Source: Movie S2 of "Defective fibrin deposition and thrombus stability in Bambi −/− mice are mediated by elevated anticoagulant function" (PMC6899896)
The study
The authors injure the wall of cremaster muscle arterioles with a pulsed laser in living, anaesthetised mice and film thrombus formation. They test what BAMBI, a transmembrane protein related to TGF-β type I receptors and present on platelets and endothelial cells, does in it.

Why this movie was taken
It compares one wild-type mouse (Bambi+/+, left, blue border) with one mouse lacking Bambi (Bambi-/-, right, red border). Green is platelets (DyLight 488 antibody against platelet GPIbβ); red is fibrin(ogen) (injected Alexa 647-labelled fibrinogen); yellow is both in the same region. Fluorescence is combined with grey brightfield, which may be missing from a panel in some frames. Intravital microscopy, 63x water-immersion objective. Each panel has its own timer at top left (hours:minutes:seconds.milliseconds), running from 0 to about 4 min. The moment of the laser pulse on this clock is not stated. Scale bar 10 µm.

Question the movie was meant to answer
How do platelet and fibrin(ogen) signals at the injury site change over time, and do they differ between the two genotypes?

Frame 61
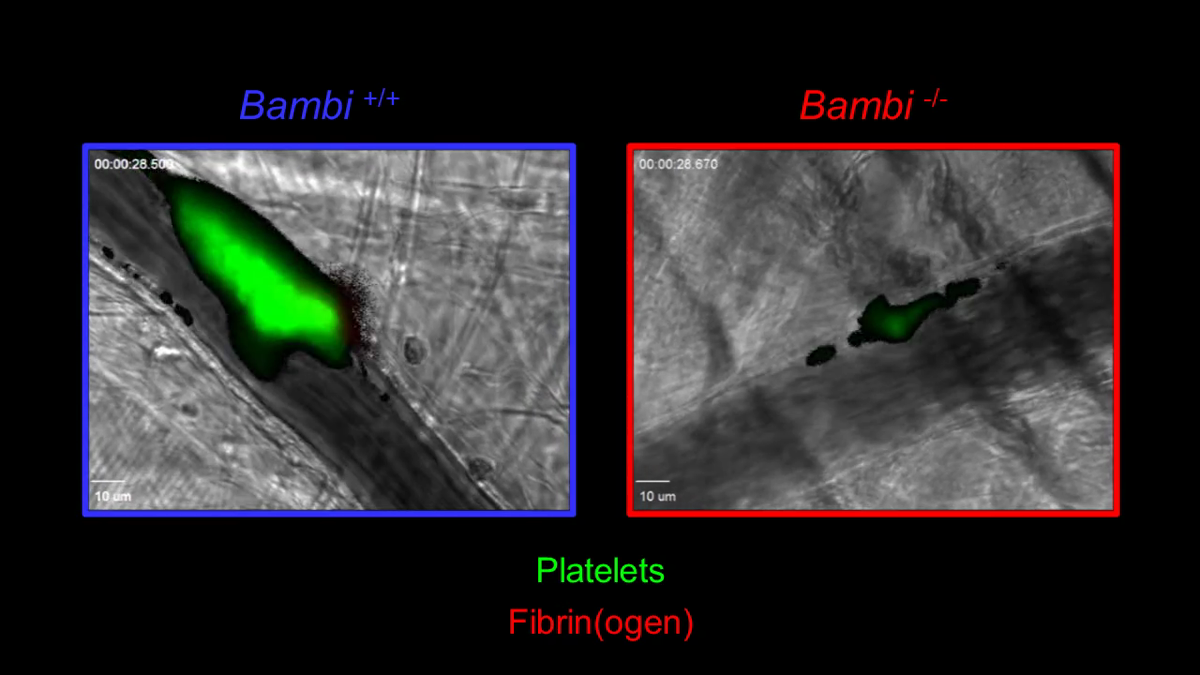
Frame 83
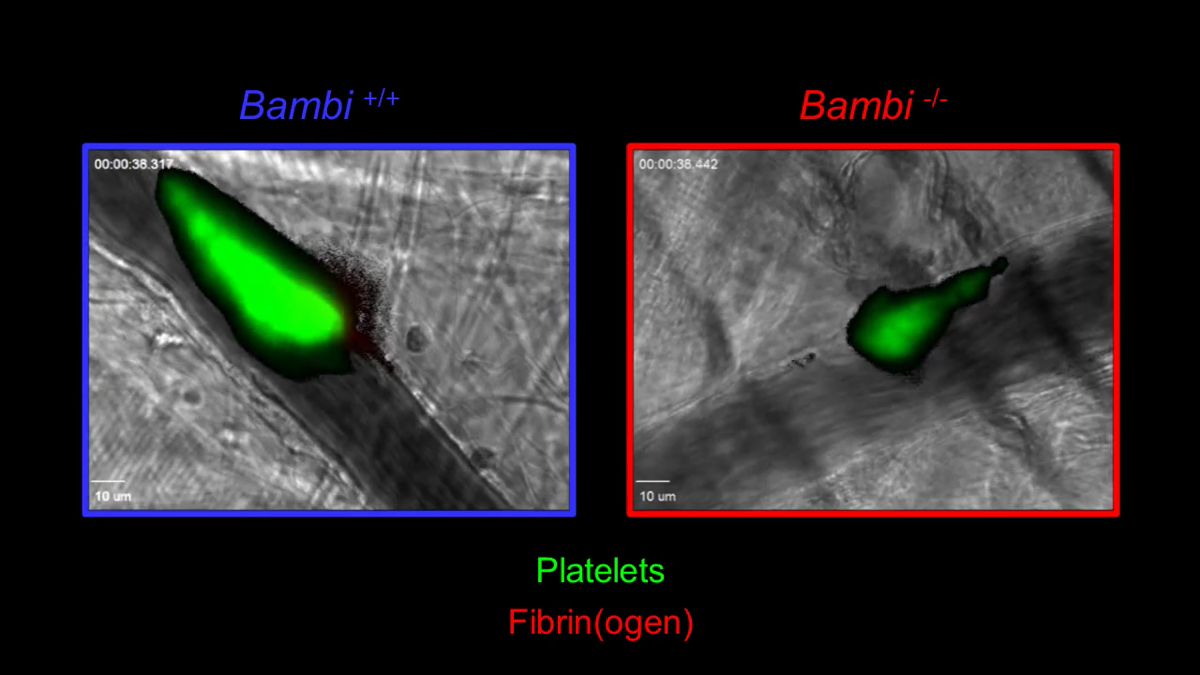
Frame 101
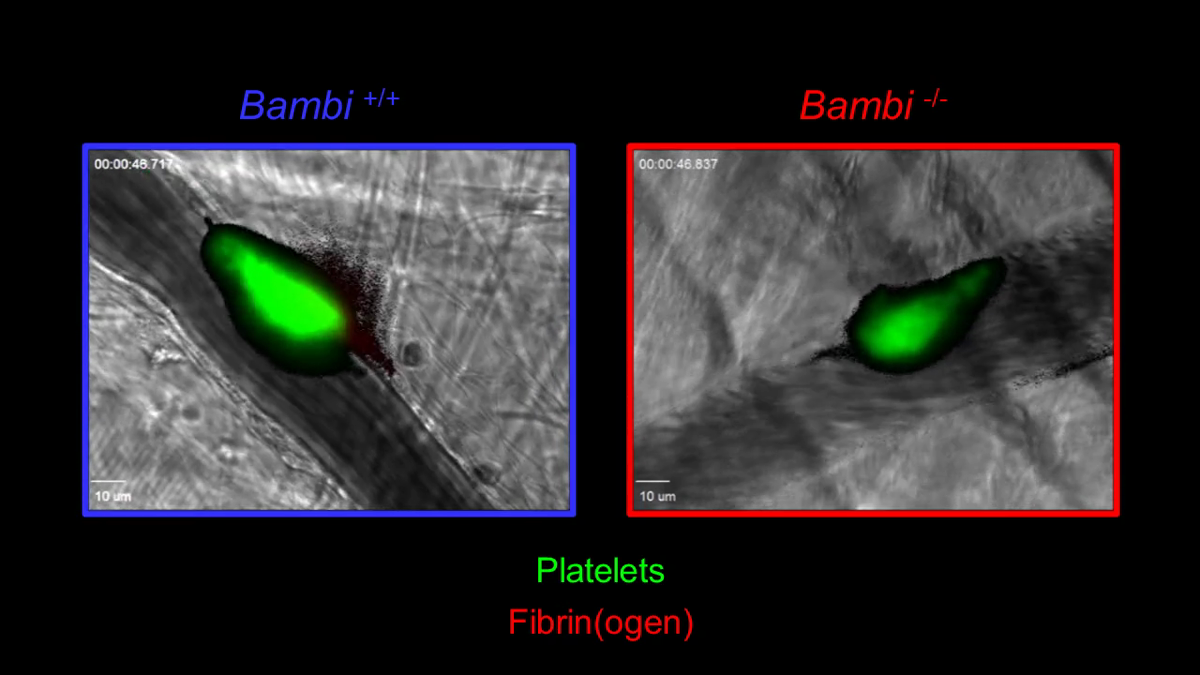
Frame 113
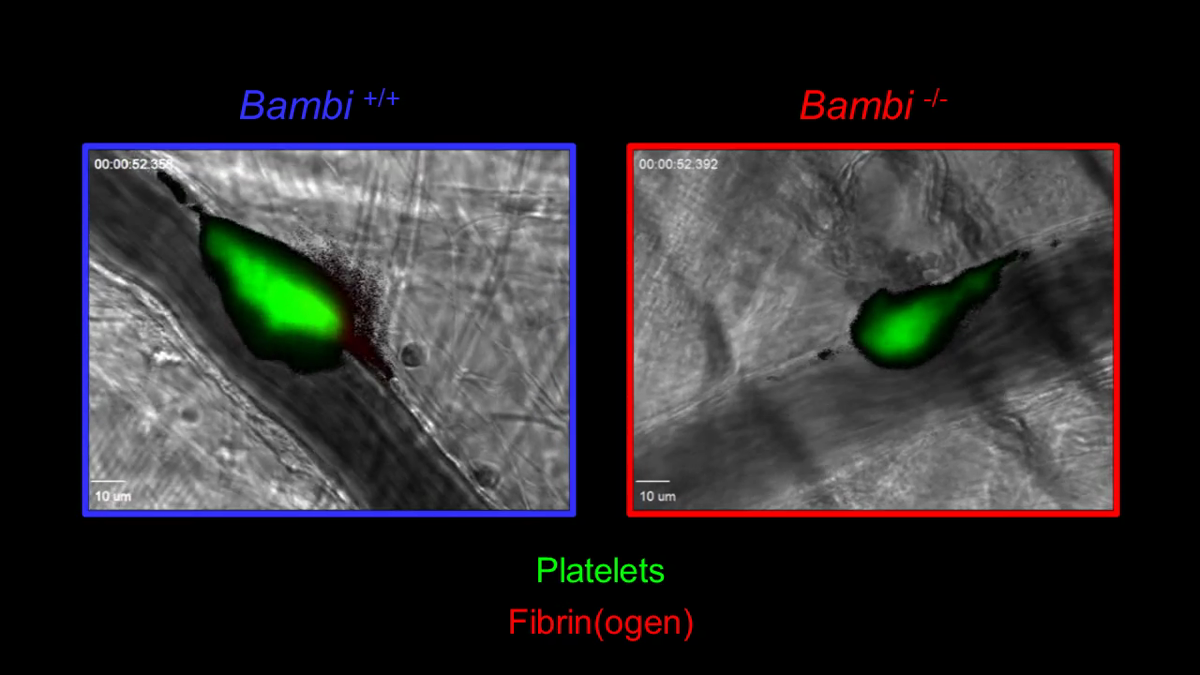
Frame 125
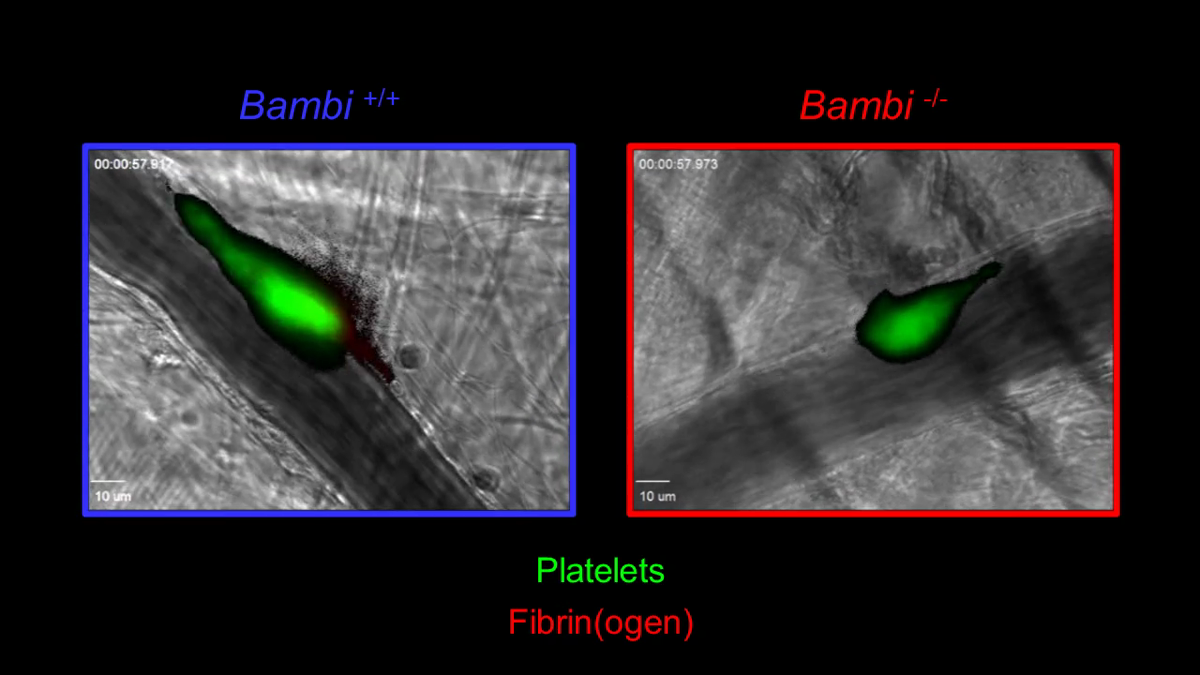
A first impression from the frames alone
Transient platelet beads seem to appear progressively farther from the knockout injury, probably upstream. Seen: tiny GPIbβ beads keep appearing on the same wall, on the blunt side of the thrombus. In the sampled frames they are close to the thrombus at about 28-52 s, clearly farther away by about 55-72 s, and near the end of the visible vessel at about 105-145 s and again after 220 s. One later bead (frame 344) lies a little closer, so the trend is not strictly monotonic. Inference: the main tail lengthens and breaks off on the other side, so these beads are probably upstream, where released ADP or thrombin should not be carried. An adhesive state could spread from cell to cell along the endothelium (calcium or gap-junction signalling, local VWF release). Other options are widening flow disturbance, reversed flow, or chance captures. The notes treat these beads as isolated events.

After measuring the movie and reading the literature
Platelet specks step upstream along one injured vessel
In one injured mouse arteriole, brief platelet specks stuck to the injured-side wall first just upstream of the clot, then about 30 and then about 50 to 70 micrometres away, while the earlier places stopped catching them; none of five other vessels clearly repeated this order.

The ordered march was seen in one vessel and was clear in 0 of 5 comparison panels. Its proposed cause, an adhesive state spreading along the endothelium, could not be tested: there are no calcium, VWF or P-selectin labels, and images are 1.4 s apart.

Within that vessel the observation holds. A thrombus usually trails downstream; the specks here sit on the other side. All 55 detections lie within 3 µm of the injured-side wall, none appears in 16 images before injury, and none on the opposite wall of that segment. They occupy the wall 4-15 µm from the thrombus until 52 s, a zone roughly 25-40 µm away at 55-76 s, and, after a silent gap, roughly 47-70 µm away from 101 s. The near zone is occupied in 13 of 23 images and then in 0 of 134; the far zone is empty in 58 of 58 images at 22-100 s. Taking 9 bursts as units, rho is -0.92, p 0.0008, in a movie picked for this pattern. It is three steps: there is no trend inside the first step or significantly after 100 s, some later beads lie closer again, and the view ends there.

This side is probably upstream: the tail, the mass lost at about 93-98 s and the later remnants go the other way. Far-wall sharpness and drift do not explain the late far beads, although the near wall was sharpest when it held beads. Stagnation ahead of a thrombus could hold the first specks but hardly the last.

Other vessels give mixed support. Delayed upstream specks were detected in 3 of 5 panels and seen by eye in 2, both wild type. One panel had none, and one knockout panel had distant platelets from the start. The wild-type panel of this movie also has opposite-wall specks. So sporadic wall capture is probably ordinary, and the order may be chance among a few sticky sites.

That the near wall loses its specks also sits badly with a spreading adhesive front. The nearest paper opened reports an endothelial calcium wave of about 197 µm after laser injury, without platelets. The source-paper text passages, Figs 1, 3, 4 and 7 and the supplement passages do not discuss specks; Fig 5 was not opened. Searches found no outward sequence.

Decisive test: raw fluorescence at higher speed over a longer upstream segment, with endothelial labels, in many vessels of both genotypes.

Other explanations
1. Chance capture at a few sticky sites that looks ordered in one selected vessel: about 0.35. For: the order is clear in 0 of 5 other panels; beads recur at s about 40, 20 and 7; the wild-type panel of the same movie shows specks on its opposite wall as well, so wall capture need not follow the injured side. Against: 9-burst permutation p 0.0008, weakened by selection.
2. Flow disturbance ahead of the thrombus: about 0.1. For: stagnation zones directly upstream are described (PMC3788741), which could hold the near beads. Against: far beads lie 47-70 µm away and appear after most platelet mass was lost.
3. Focus, drift or display-threshold artefact: about 0.1. For: the near wall was sharpest when it held beads; raw fluorescence is unavailable and most beads sit at threshold and show as black. Against: far-wall sharpness was similar with and without beads, drift was small, and there were 0 detections before injury.
4. Reversed flow or beads shed from the thrombus: about 0.03. Against: tail, embolus and remnants go the other way.
5. One object crawling or rolling upstream: about 0.02. Against: several beads at once and empty gaps of about 25 s.

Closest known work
Nearest opened: PMC13738708 (only 2,827 characters available): after laser injury of single endothelial cells a calcium wave spreads, slows and stops about 197 µm away, with ATP signalling. Same: injury information travels along uninjured endothelium over this range. Differs: calcium, not platelets. Left as new: a stepwise upstream order of brief platelet capture, in one vessel.
Opened by passages: PMC3788741, stagnation zones directly upstream of arteriolar thrombi. Same: upstream platelet setting. Differs: local, no outward order.
Not opened, openings of abstracts only: PMC10231993 and PMC10231982, endothelial phosphatidylserine and fibrin after laser injury; PMC4627739, a model with an autowave of platelet adhesion.

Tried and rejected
Automatic detection over all 18 panels was swamped by dark lumen and textured wall. Wall kymographs were drawn for 8 other panels and 5 of these were counted. The first count of delayed upstream specks was 4 of 5; I reduced it to 3 because the knockout panel without hirudin had platelets far along the wall at onset. The count starts only once a large thrombus piece defines an edge, and that edge is carried forward, so distances there are approximate, especially in the knockout + hirudin panel. In the wild type + IgG panel the delay was only about 13 s for about 20 µm, and faint specks may be present at frame 95, which does not match 0.7 µm/s. The main-movie row of a check is unusable because fragments misplace its edge. The direct bead versus no-bead sharpness test failed on missing values.

